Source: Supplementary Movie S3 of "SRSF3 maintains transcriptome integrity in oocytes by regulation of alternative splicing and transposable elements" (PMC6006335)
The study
The authors delete Srsf3, which encodes a splicing regulator, specifically in growing mouse oocytes (Zp3-Cre+, Srsf3 f/f) and ask what this does to the oocyte's RNAs and to meiosis. Fully grown oocytes are collected at the germinal vesicle (GV, intact nucleus) stage, held there with the inhibitor Milrinone, then matured in Milrinone-free medium.

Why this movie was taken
It is one of the live recordings comparing control and mutant oocytes during in vitro maturation. It shows one mutant oocyte, labelled KO-2. The oocyte was injected with RNAs for EB3-mEGFP (green, microtubules) and H2B-RFP (red here, DNA/chromosomes). Left panel: fluorescence; right panel: greyscale view of the same oocyte, apparently transmitted light. Spinning-disk confocal, 63x objective, 3D time-lapse. The printed clock runs from 00:00 to 26:40, read as hours:minutes, so about 10 min per frame over 161 frames. No scale is stated for the movie.

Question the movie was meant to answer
Does this oocyte without SRSF3 progress through meiotic maturation, and if so, when, and how do its nucleus, chromosomes and microtubules behave?

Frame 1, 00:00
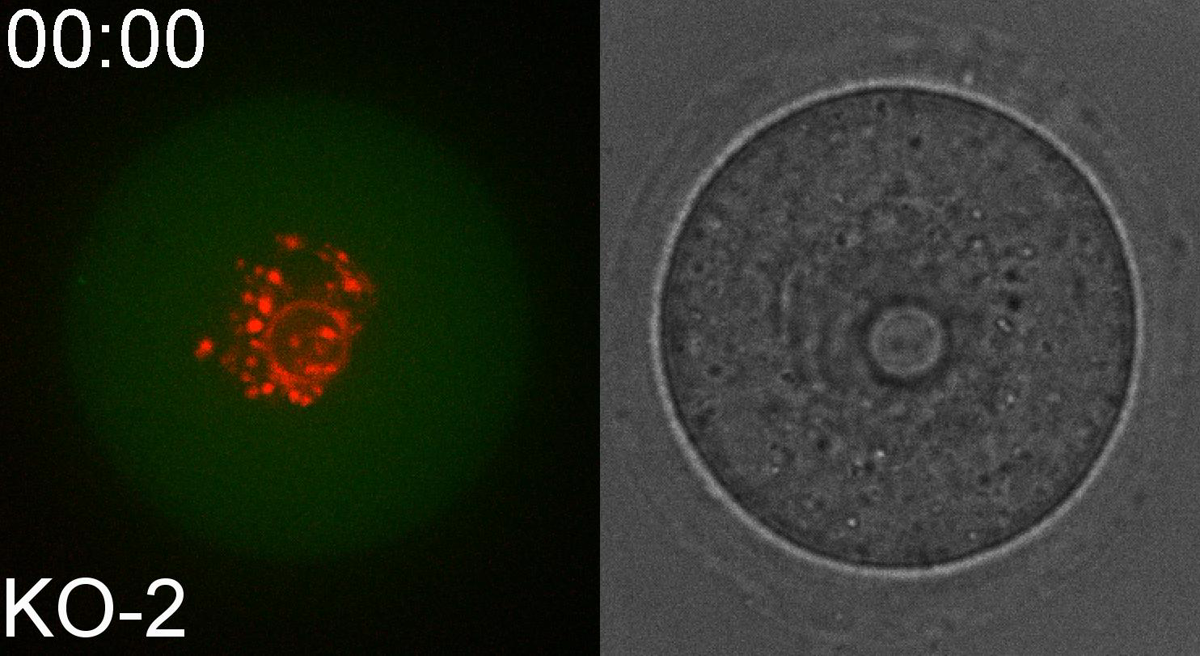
This fully grown mouse oocyte is still in prophase I arrest, with its large nucleus, the germinal vesicle (GV), apparently intact. Normally, high cAMP keeps CDK1-cyclin B inactive. Milrinone preserves that state by blocking the phosphodiesterase PDE3A, and washing it out lets cAMP fall and CDK1 switch on. In wild-type oocytes the GV then usually breaks down within a few hours, chromosomes condense, microtubule-organizing centres build a spindle that moves to the cortex, and a small polar body is extruded roughly 8 to 12 hours after release. The oocyte is nearly silent in transcription by this stage, so it relies on RNAs made and spliced during growth, the period when SRSF3 was missing here. The movie asks whether that store can support these steps.

H2B-RFP marks a chromatin rim around the nucleolus, the round body also seen in transmitted light, plus many bright clumps, probably heterochromatin, spread through the nucleus. The rim resembles the surrounded-nucleolus arrangement typical of fully grown oocytes, although much chromatin lies away from it. No condensed chromosome cluster is present. EB3-mEGFP is faint and diffuse, with no spindle resolved, and the single round cell has no polar body in view.

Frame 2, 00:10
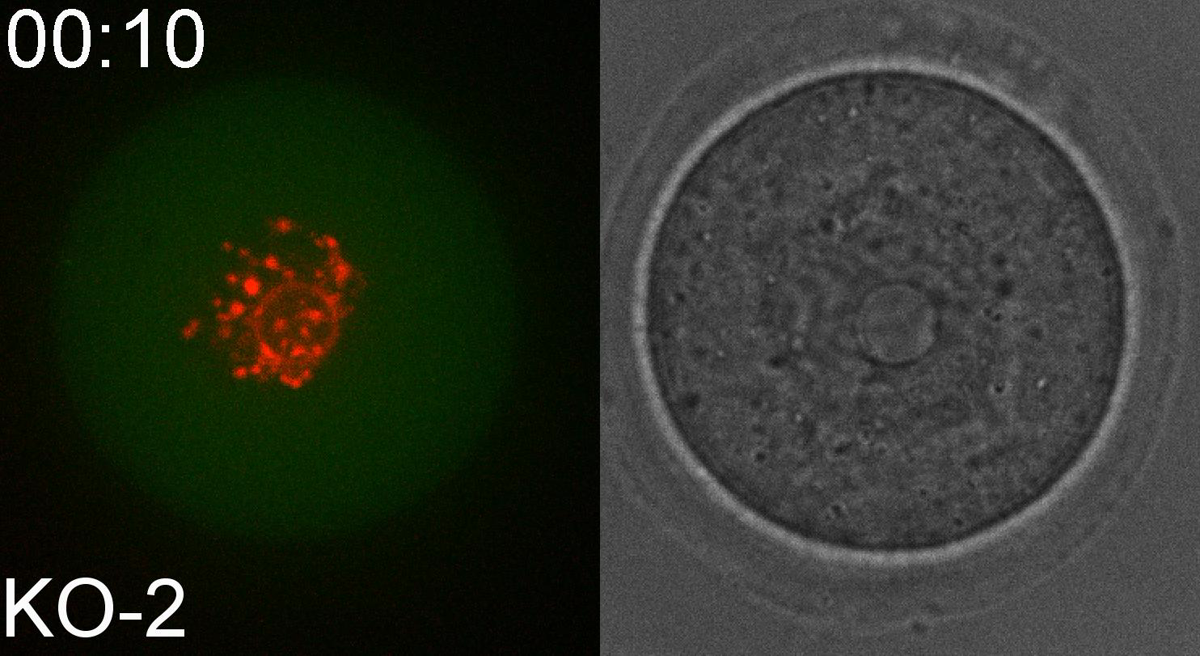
The oocyte remains in prophase I arrest, with no visible step toward meiotic resumption in these ten minutes. H2B-RFP still outlines the nucleolus as an unbroken rim, and the surrounding chromatin clumps keep nearly the same arrangement, moving mostly together with the whole cell. A few clumps over and beside the nucleolus have changed relative position slightly. This could be a small rotation of the nucleus or local chromatin jostling, but it is not condensation into chromosomes. The nucleolus looks paler in transmitted light, yet its intact chromatin rim argues for a focus change rather than disassembly.

EB3-mEGFP stays diffuse, so no microtubule asters or spindle have formed around the nucleus. This says little about SRSF3 loss so far: wild-type oocytes also usually need longer than this for CDK1 activity to build enough to break down the GV.

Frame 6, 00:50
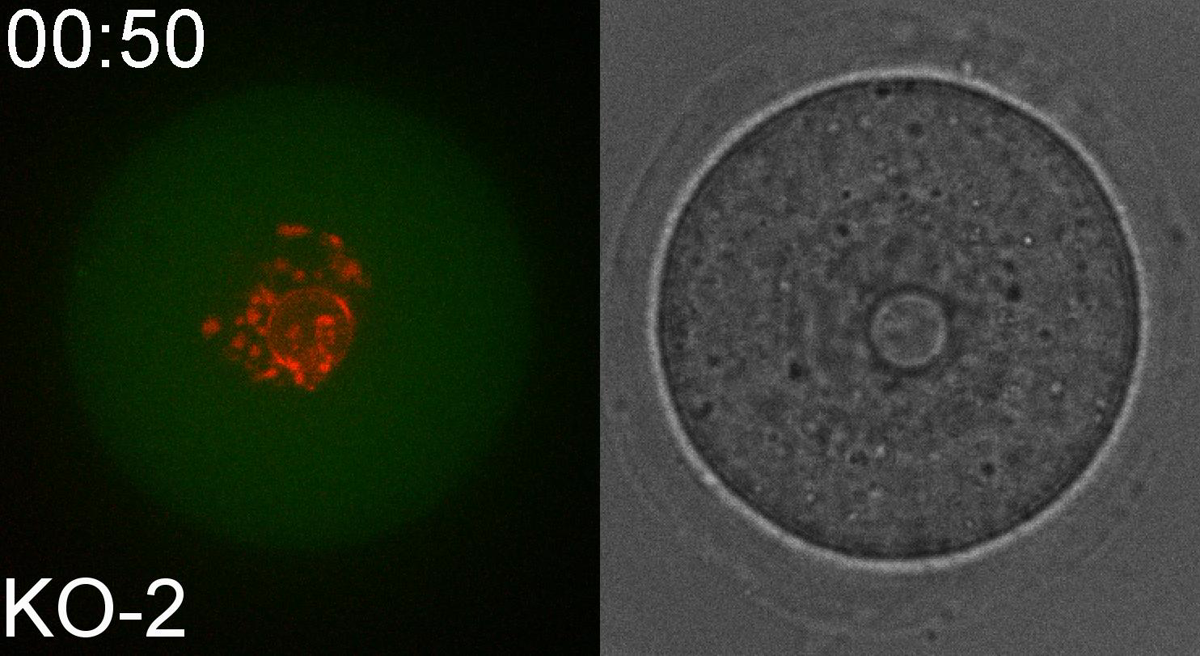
The oocyte is still held in prophase I at 50 minutes, with no sign that CDK1 activity has crossed the threshold for GV breakdown. The nucleolus, which usually dissolves around breakdown, persists as a sharp round body with its H2B-RFP rim. Its clear return in transmitted light supports the earlier reading that its paling was a focus effect. The outlying chromatin clumps have neither gathered nor condensed into chromosomes.

The clumps shift around and over the nucleolus, but their arrangement goes back and forth rather than progressing. This fits a nucleus that rocks or rotates slightly, or small differences in the depth sampled. In other mouse oocytes, actin and microtubule forces in the cytoplasm agitate the GV, which could contribute here. EB3-mEGFP remains diffuse, with no asters resolved. In the study's control recording, on its own clock, the nucleolus was gone by 00:30, so this oocyte may already be lagging. Many wild-type oocytes are still at the GV stage this early, though, and whether both clocks start equally long after Milrinone washout is not stated.

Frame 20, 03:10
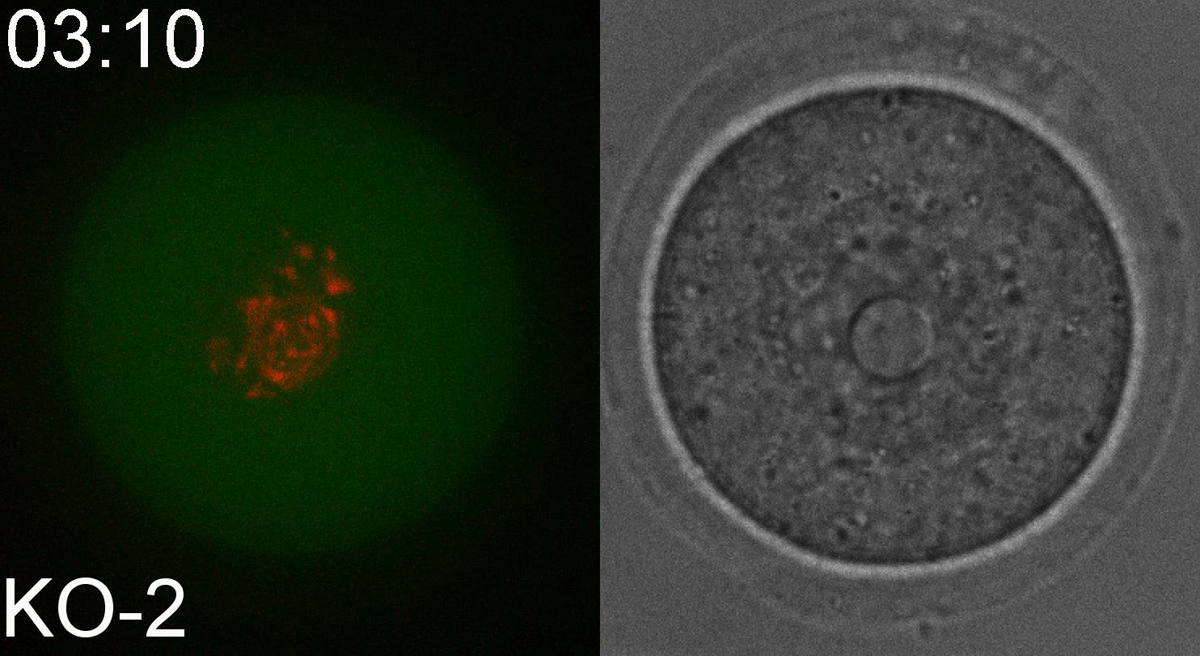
The oocyte is still at the GV stage after more than three hours, when most wild-type oocytes, in other work, have broken down the GV or are about to; the study's control recording shows breakdown by 00:30. The nucleolus persists as a sharp round body with H2B-RFP around it, and the outlying clumps stay spread through the nucleus instead of condensing into chromosomes. CDK1 activity has therefore probably not reached the breakdown threshold. Weak CDK1 activation, caused by mis-spliced stored RNAs, is one possible explanation, but this movie cannot tell it apart from general ill health. The unstated gap between washout and the first frame is a poor excuse for the lateness: if filming began after washout, the true wait is even longer.

The clumps keep jostling around the nucleolus without a lasting direction, so the nucleus is still being agitated rather than remodelled. H2B-RFP dims gradually across all the chromatin, which suggests bleaching more than decondensation. Diffuse EB3-mEGFP remains detectable, so the lack of asters or a spindle is not simply loss of the reporter, and it fits an oocyte that has not resumed meiosis.

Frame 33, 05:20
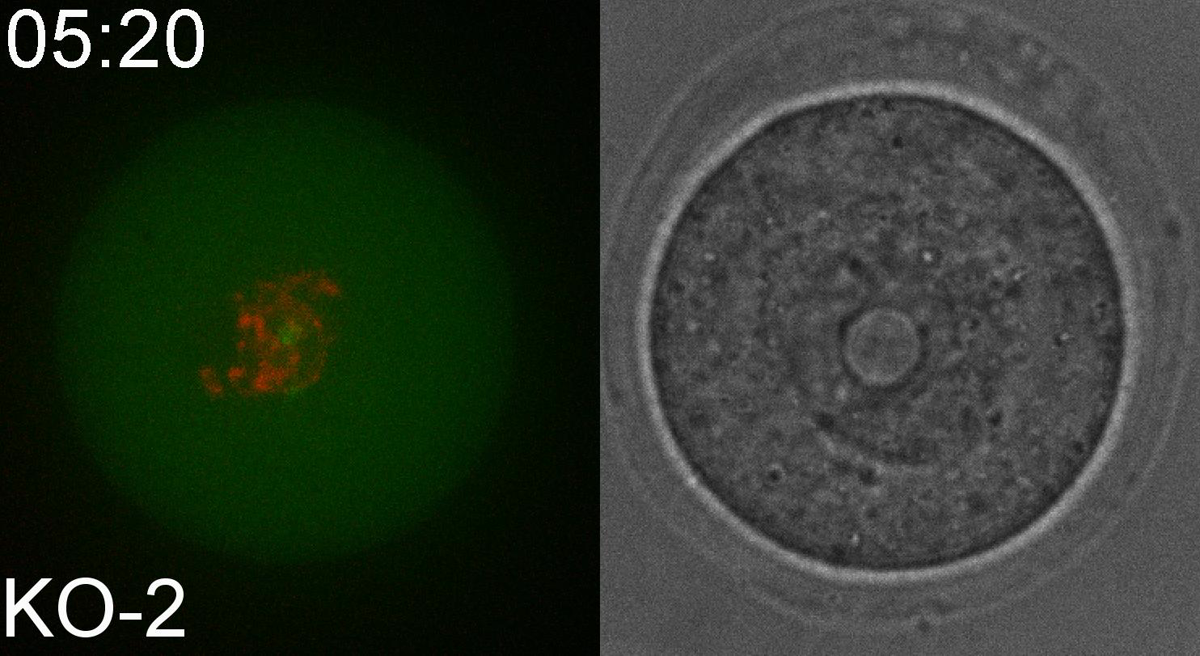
The oocyte has not broken down its GV, but microtubules are starting to organise at the nucleus, the first hint that it is leaving complete quiescence. EB3-mEGFP, diffuse until now, appears abruptly as a focus over the nucleolus at about 03:40, with a second at the nucleolar margin from 04:00, and the main focus brightens further from 04:50. These are probably microtubule-organizing centres on the nuclear surface, lying above or below the nucleolus and overlapping it in this view. In wild-type oocytes PLK1 and dynein loosen, stretch and fragment such centres along the nuclear envelope before breakdown (PMC4501430), so partial kinase activation is plausible here.

The foci have now been present for over an hour and a half without breakdown. In the study's control recording similar foci appear only about twenty minutes before the nucleolus is lost. The early steps may therefore be starting while CDK1 stays below the breakdown threshold.

The nucleolus keeps its size and sharp edge, and the chromatin clumps shift and blur together but cover about the same spread overall, which fits rotation or focus better than clear condensation. A curved boundary beside the nucleolus may be the GV edge. No individual chromosomes or spindle are resolved, so the nucleus lags behind the typical wild-type schedule.

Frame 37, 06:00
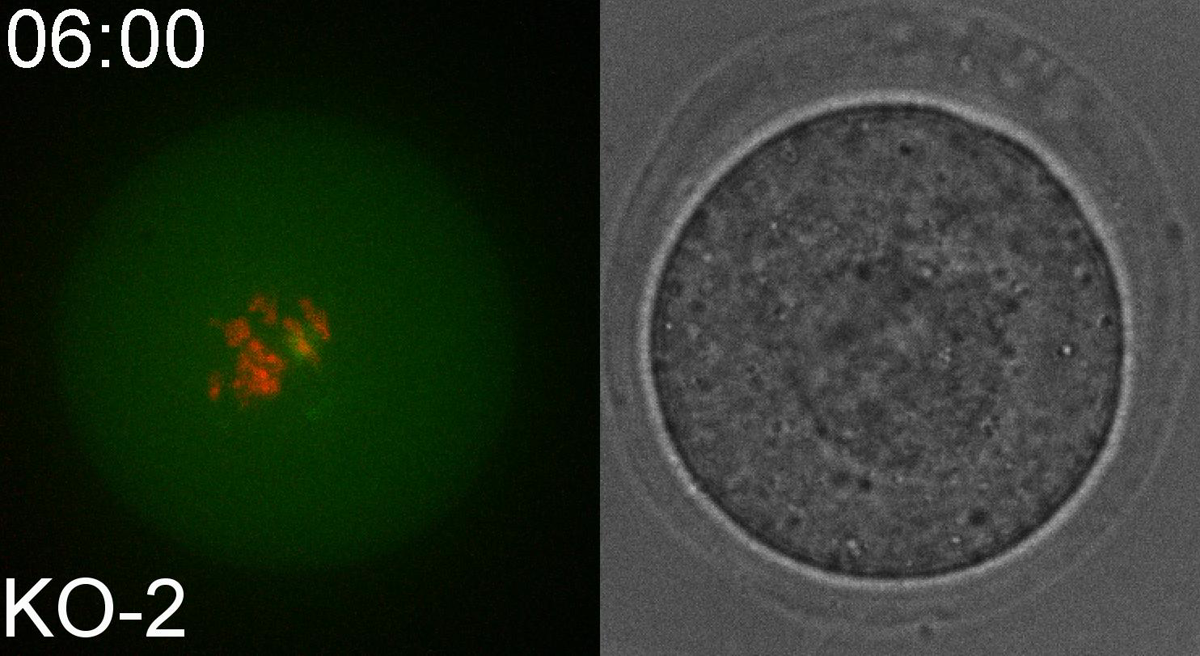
The oocyte has resumed meiosis: its GV appears to break down at about 05:50 to 06:00. The nucleolus keeps its width but loses contrast from 05:40, then vanishes within one ten-minute step. The H2B-RFP rim disappears with it, which argues against the focus effect behind the earlier paling. The chromatin has become separate, compact bodies, probably condensing bivalents. CDK1-cyclin B has therefore probably crossed its threshold, driving lamina disassembly, nucleolar dissolution and chromosome condensation together, although the nuclear envelope itself is unlabelled.

EB3-mEGFP brightens into an elongated focus against the chromosomes on one side, with a fainter spot nearby. Microtubule-organizing centres are probably nucleating microtubules that can now reach the chromosomes, but no bipolar spindle is resolved.

The earlier suspicion of weak CDK1 activation now fits a delay rather than a block. Breakdown is late against the typical wild-type timing of a few hours, and more than five hours later on the clock than in the study's control recording, although the two washout times are not stated.

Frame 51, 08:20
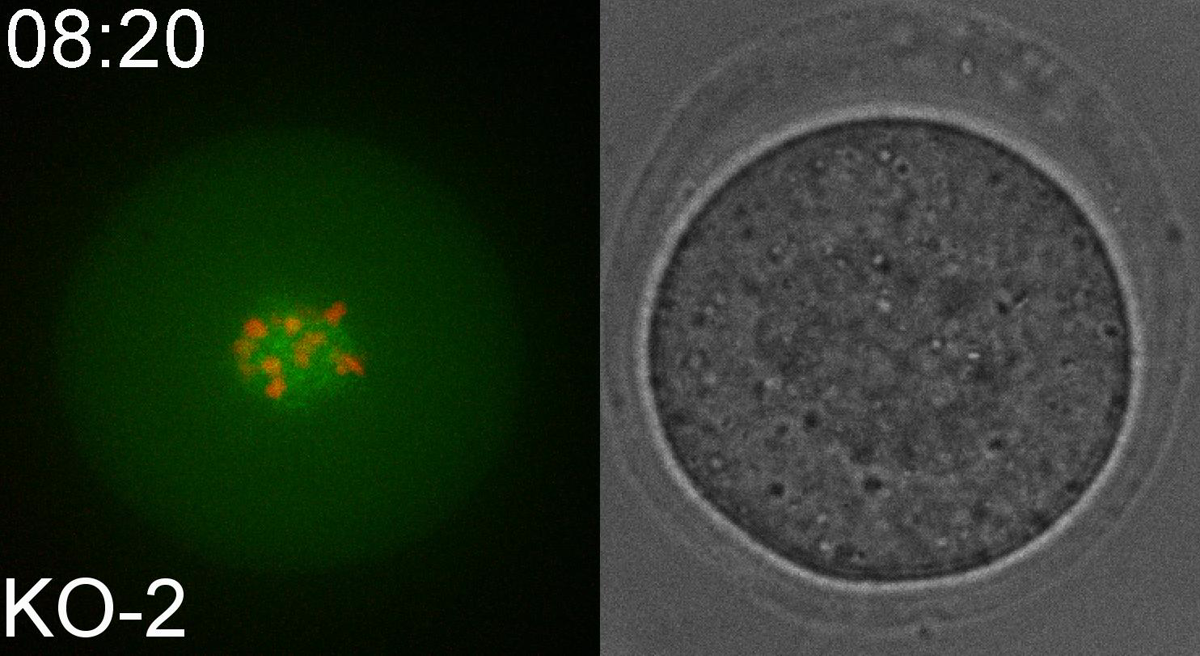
The oocyte is building an acentrosomal spindle around its chromosomes, so SRSF3 loss has not blocked the first steps after GV breakdown. Between 06:00 and 06:50 the scattered chromosomes are gathered into a compact bar, while EB3-mEGFP spreads from one side to both. This is unlikely to be a metaphase plate, because the bar loosens from 07:30. As the microtubule mass grows, H2B-RFP resolves into separate bodies, by 08:20 distributed over and around a rounded EB3-mEGFP mass.

In wild-type oocytes, microtubule-organizing centres and chromatin-driven Ran-GTP signalling build a similar microtubule ball, and growing microtubules and chromosome-arm motors carry bivalents to its surface. The same process is probably at work here. Fewer bodies are resolved than the expected 20 bivalents, probably because of overlap.

No clear poles or stable chromosome alignment are visible, so this is early prometaphase. A ball about two and a half hours after breakdown is broadly compatible with wild-type pace, so the lateness so far probably lies mostly before breakdown.

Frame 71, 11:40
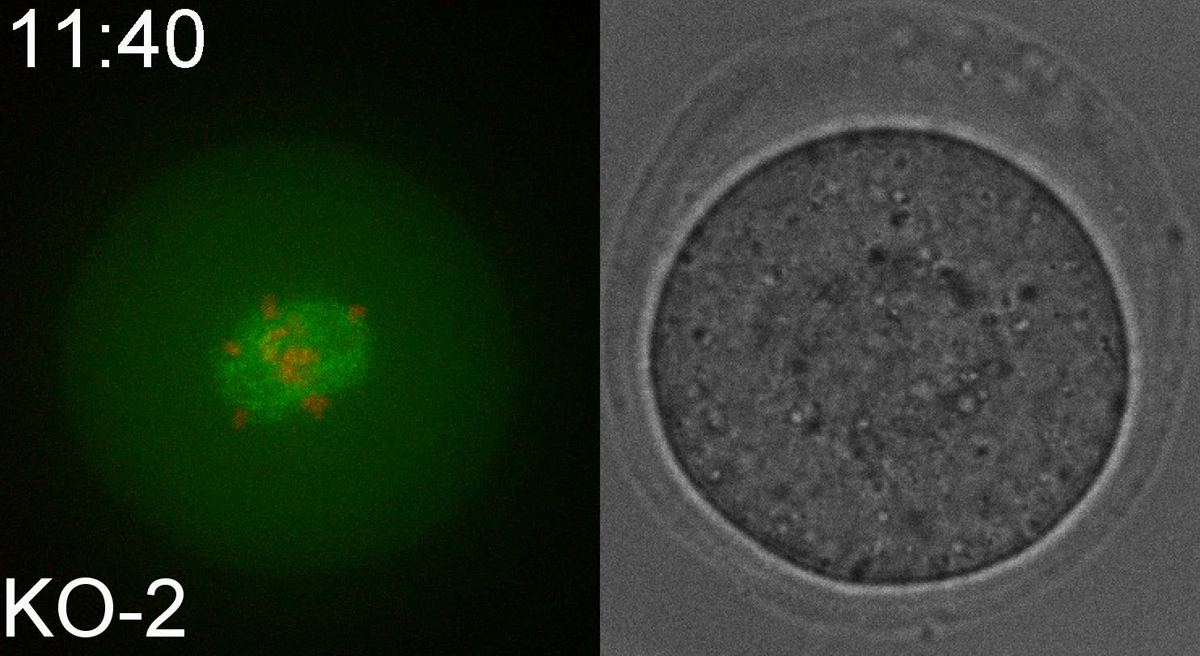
The oocyte's spindle is elongating from a ball into a broad, probably bipolar barrel, but its chromosomes are only partly aligned. Until about 09:30 the chromosomes lie mostly around the rim of the EB3-mEGFP mass. From 10:00 to 11:10 the mass enlarges and becomes oval while many chromosomes gather over its middle. By 11:40 that cluster lies roughly across the long axis, as a forming metaphase plate would, yet several bodies sit at the spindle's edges, some toward its ends.

Antiparallel microtubule sliding by kinesin-5, with sorting of microtubule-organizing centres, probably drives elongation, as in wild-type oocytes (PMC12457643). The outliers may lack stable biorientation or be late to congress. This is not clearly slow: at a similar time after breakdown, nearly six hours, the study's control oocyte also had only a loose band with bodies off to the sides, and overlapping depths could hide some alignment here.

The spindle is still central, with no migration or anaphase seen. The control's spindle lay nearly halfway from the cell centre to the cortex by this stage, but its nucleus had started off centre, so the difference is only suggestive.

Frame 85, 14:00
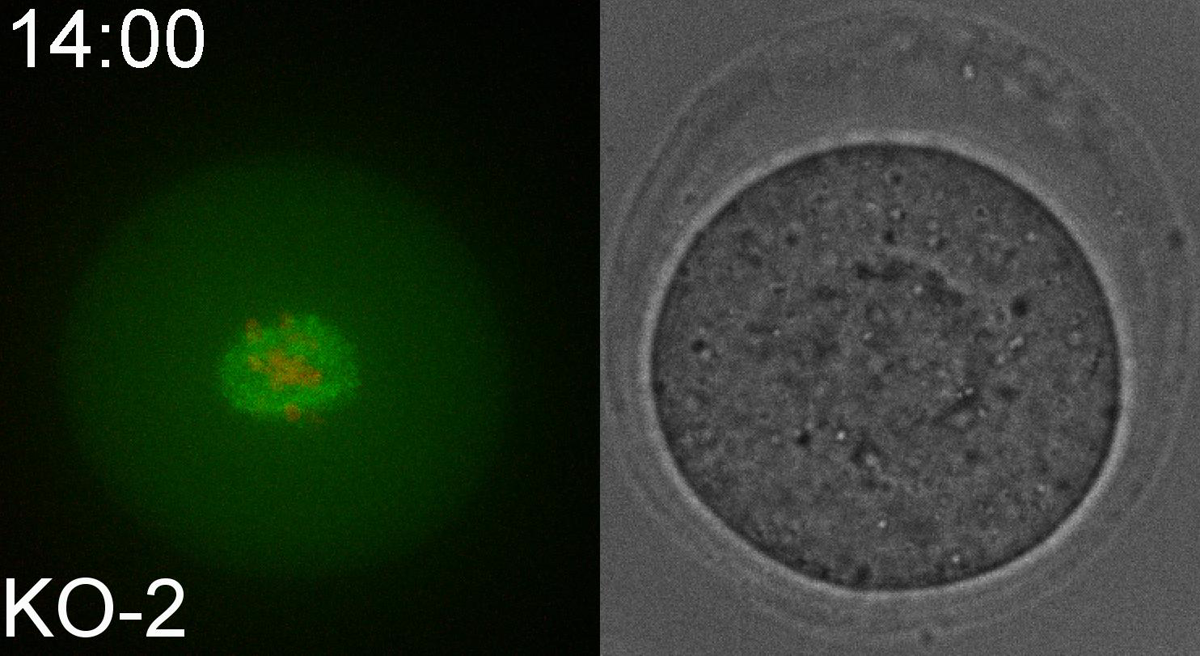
The oocyte is congressing its chromosomes but stays in prometaphase I. By 12:30 to 12:50 the bodies near the spindle ends are gone, and most H2B-RFP forms an irregular band across the spindle, with a few stragglers at its flanks. Kinetochore attachment and chromosome-arm motors probably drive this gathering. The band never tightens into a plate, and by 14:00 its core is broader again, from unstable biorientation or spindle rotation.

The elongation noted at 11:40 has not continued: the EB3-mEGFP mass becomes shorter and rounder by 12:30, then a compact oval without focused poles. Tilt could add to this, but weak pole sorting or force balance is plausible.

About eight hours after breakdown the study's control oocyte had gathered its chromosomes across a bipolar spindle that had moved more than halfway to the cortex, and it was still about two hours from anaphase. Here the spindle remains central and poorly bipolar, so alignment and migration now look behind, while anaphase is not yet overdue. Unstable attachments could explain the loose band, and absent migration suggests a separate, possibly actin-related, problem; neither is tested here.

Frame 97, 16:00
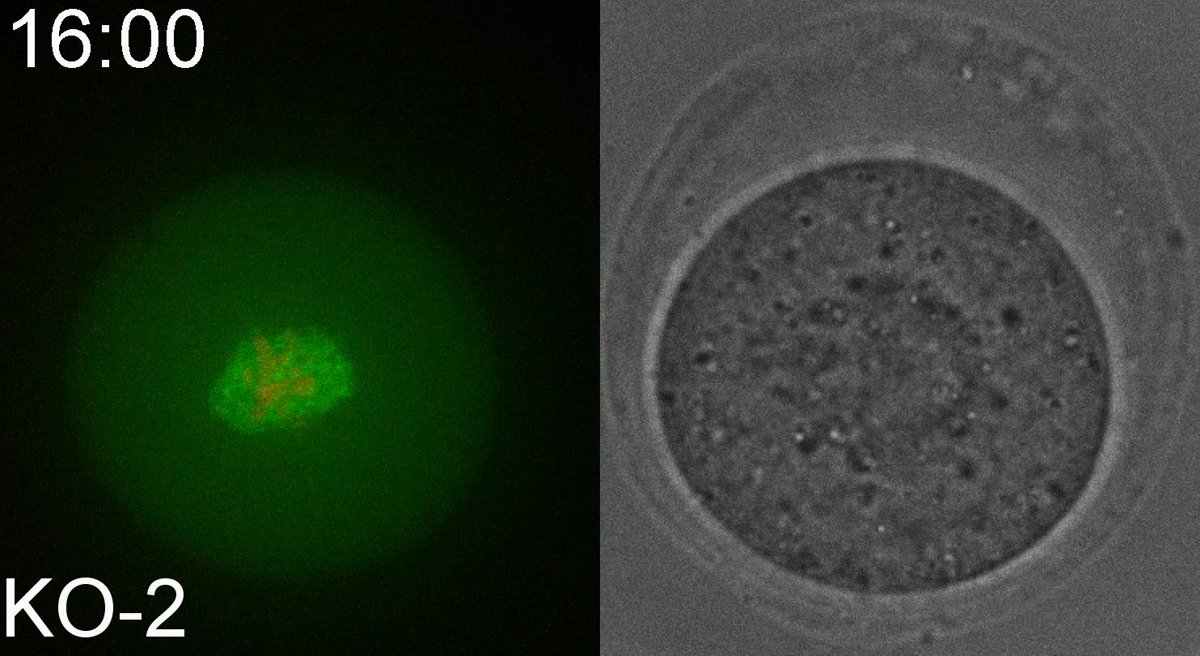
The oocyte remains in prometaphase I about ten hours after GV breakdown, with its chromosomes still rearranging but neither forming a stable plate nor separating. The H2B-RFP band loosens into scattered bodies around 15:00, then gathers again by 16:00 into an irregular, branched cluster largely inside the spindle. Flank stragglers are still distinct at 15:50 and ten minutes later touch the cluster's arms, too brief a change to call them captured. Repeated gathering and loosening fits kinetochore attachments that form and are lost, but spindle rotation could add to it.

The EB3-mEGFP mass stays oval and becomes slightly more oblique and uneven, still without focused poles. Microtubule growth evidently continues, yet the spindle has not moved from the cell centre. The study's control oocyte entered anaphase about ten hours after its breakdown from an aligned, near-cortical spindle. This one reaches the same age unaligned and central, so a prometaphase delay is becoming likely, possibly with the checkpoint restraining APC/C, but arrest cannot be called yet.

The oocyte's diameter shrinks by about 4% over these two hours within an unchanged zona, suggesting modest water loss, or a section drifting from its equator.

